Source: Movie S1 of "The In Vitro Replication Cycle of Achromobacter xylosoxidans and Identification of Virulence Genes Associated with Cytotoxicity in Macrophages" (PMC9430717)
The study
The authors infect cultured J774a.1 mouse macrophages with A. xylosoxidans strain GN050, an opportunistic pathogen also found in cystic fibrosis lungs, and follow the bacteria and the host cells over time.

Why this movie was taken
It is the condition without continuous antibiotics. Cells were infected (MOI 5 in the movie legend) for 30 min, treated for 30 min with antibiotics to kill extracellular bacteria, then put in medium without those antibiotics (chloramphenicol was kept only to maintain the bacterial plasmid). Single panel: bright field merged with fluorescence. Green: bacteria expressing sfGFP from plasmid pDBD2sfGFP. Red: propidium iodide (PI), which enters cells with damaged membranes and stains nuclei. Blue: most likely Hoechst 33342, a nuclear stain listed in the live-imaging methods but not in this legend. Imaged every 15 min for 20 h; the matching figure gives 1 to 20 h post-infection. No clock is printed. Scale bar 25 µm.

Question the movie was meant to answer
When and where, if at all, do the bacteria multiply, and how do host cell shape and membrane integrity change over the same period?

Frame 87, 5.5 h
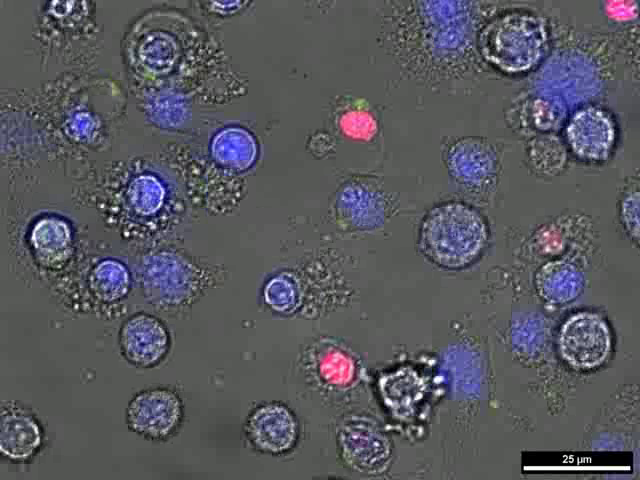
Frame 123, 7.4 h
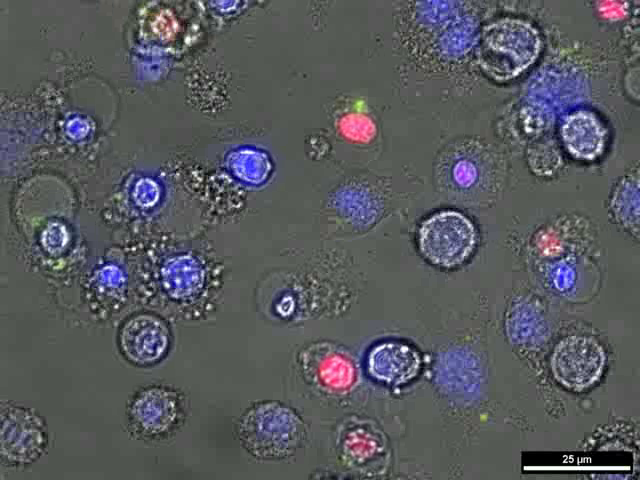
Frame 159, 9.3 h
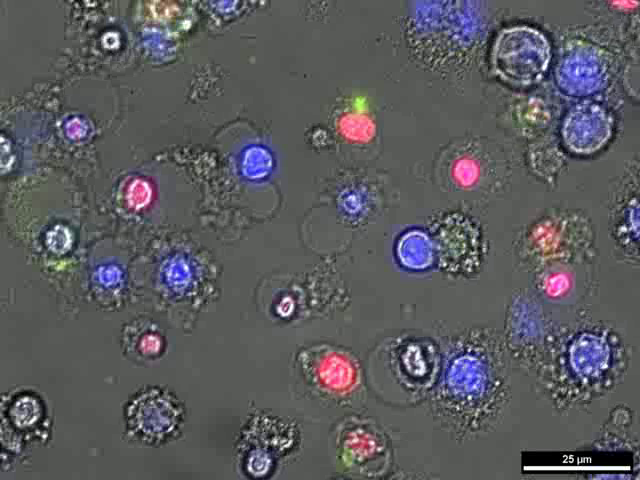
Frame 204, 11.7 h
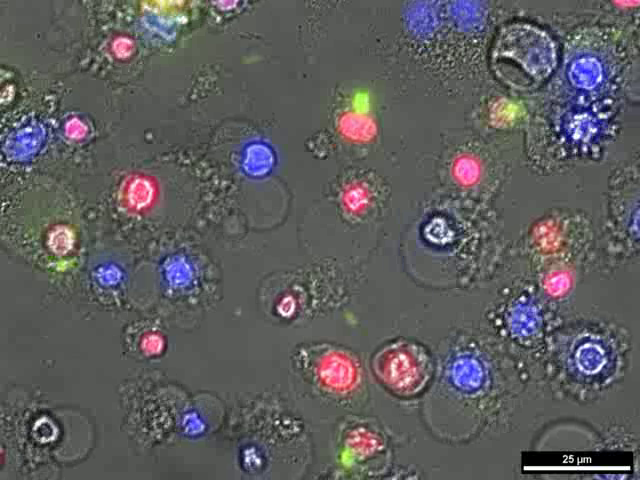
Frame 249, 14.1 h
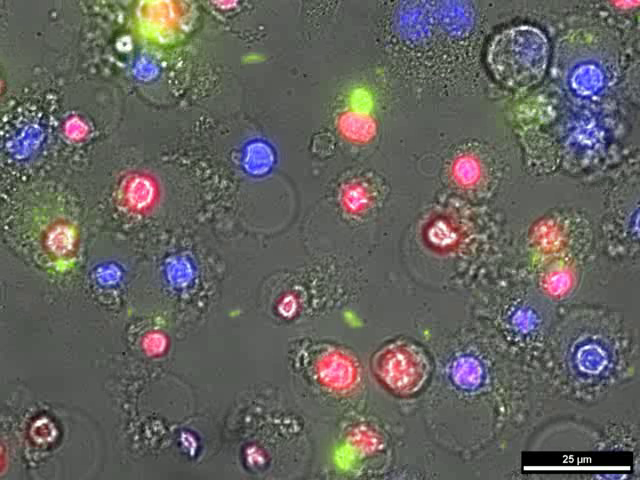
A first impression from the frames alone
One split nuclear body avoids collapse and keeps a smooth, strongly DNA-stained, almost PI-free nucleus for about 14 h. Seen: this cell split by 5.5 h and ballooned by about 8.3 h. Its nucleus stays round and evenly stained until 20.0 h, with only a small side bleb, while other split cells shrink and fill with PI within a few hours. Its vesicle cluster stays behind nearby. The balloon outline also lasts for many hours. Inference: it may be a resealed, membrane-bound nuclear fragment (karyoplast) cut off from the degradative cytoplasm, rather than a slow version of the common route. ESCRT-type membrane repair is another possibility. This is a single cell.

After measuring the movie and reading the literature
A split-off dead-cell nucleus leaks dye slowly
One dying macrophage nucleus that looks free of the membrane-damage dye for 14 hours is in fact slowly taking it up from about 13-14 h after infection; the merged movie hides the faint signal, although this nucleus ends with the least dye of the 26 dye-positive nuclei measured.

Nothing in these movies tests membrane closure or death pathway, and the finding is one cell. Its shape is as the first reader described. Between 5.3 and 5.5 h a macrophage rounds into a Hoechst-bright body beside a heap of vesicles. Clear balloons grow from it around 8 h, and it then stays round, 7-8 um across, until 20 h.

The central claim, almost no PI for 14 h, does not hold. Movie S2, the green and red channels of the same field, registers exactly. There the nucleus turns red from 13-14 h and brightens to the end. The merge hides this: at the S2 level the body reaches last, 8 of 8 nuclei with data show no clear red in the merge, while one step brighter 9 of 9 do, one of them only weakly. The signal is centred on the nucleus and empty controls stay dark.

Waiting time is not exceptional. The body waited about 8 h from split to PI; of seven others timed by eye, F waited nearly 10 h and B stayed negative for over 10 h, while P needed about 2.4 h. Several nuclei end equally large, and clipped blue makes smoothness untestable.

One oddity survives, with limits. The body ends with the lowest PI of 26 positive nuclei, and its rise took 6.3 h against 0-2.9 h in 24 of 25 others. Its steepest slope was 6.7 grey levels per hour against 26-139 in 16 others. Against this, BB rose as slowly, though in a bright bacterial cluster; nine positive nuclei were not slope-fitted; and fixed discs may exaggerate fast rises. In the antibiotic movie the split recurs, but two well-followed bodies took up PI within about 1-3 h.

The simplest account is a dying cell that shed its cytoplasm and leaked late and slowly. The cause is inferred. Lasting resealing is contradicted by PI entry; a temporarily tight membrane is possible but untested. Hoechst or dense chromatin may dim PI, although two similarly blue nuclei became strongly red.

The paper discusses blebbing, PI and growth by whole field; its Fig. 1E appears to show late-PI and PI-negative nuclei from this field without comment. The nearest known result is nuclear exclusion from apoptotic bodies in monocytes, with variable secondary necrosis also published. The useful outcome is a caution: a blue nucleus in this merge need not be PI-negative.

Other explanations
1. Lastingly resealed karyoplast (first reader's idea): about 10%. For: separation from the vesicles and over 5 h with little PI after ballooning. Against: PI does enter and still rises at 20 h. A leaky membrane-bound body is compatible but cannot be seen here.
2. ESCRT-type repair keeping the leak small: about 5%. No marker or inhibitor; no plateau or fall of PI after onset.
3. Hoechst competition or dense chromatin dimming PI: about 20% as a contributor. For: among the strongest blue signals. Against: G and O are nearly as blue and reach PI 138 and 175. Blue is clipped, so the test is weak.
4. Display cut-off: shown to account for the 'PI-free' look, but not for the slow rise in S2.
5. Neighbour halo: not supported; PI is centred on the nucleus (+32.6 over its ring, green +8.4), and ghost-disk and empty controls stay at or below 2. The vesicle region reached 10.6, so a small haze exists.
6. PI running out: rejected; Y and Z reach about 130 and 90 after 18.4 h.

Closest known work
Nearest: PMC4490561 (opened): apoptotic human monocytes keep DNA in the main body and shed nucleus-free apoptotic bodies. Same: nucleus-rich body apart from nucleus-free vesicles. Differs: UV or serum-free apoptosis, mostly 4 h imaging, no infection, no long PI follow-up.
PMC8720079 (opened): secondary necrosis in L929 cells; dye entry is delayed without gasdermin E and leakage varies between cells. Differs: cell type, trigger, flow cytometry.
PMC10657445 (opened): NINJ1 and swelling control permeabilisation in several necrotic deaths. Differs: no split nuclear body.
PMC7614980 (opened): other Achromobacter strains cause rapid T3SS-dependent pyroptosis in human macrophages; no such bodies in the passages read.
Abstracts only: PMC12401683 (NINJ1 on apoptotic bodies), PMC9622947 and PMC9592600 (ESCRT repair).
PMC9430717: the source paper (opened).
Left as new: one slow, low-PI nuclear body in an Achromobacter-infected macrophage, and the hidden PI range of this merge.

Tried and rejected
PI read from the merge alone: rejected, hidden range below about 60 S2 grey levels. Smoothness of the nucleus: not testable, blue clipped. Misregistration between main and S2: none. Neighbour halo and PI depletion: not supported. Uniqueness by delay: rejected (F and B wait longer). Uniqueness by rise time: weakened by BB. Size: O, Q and W as large. Positions before 5.5 h and the third S3 body are approximate. Searches for self-enucleation and dye competition gave no closer match. Not run: slope fits for the remaining nuclei and tracked, rather than fixed, discs.

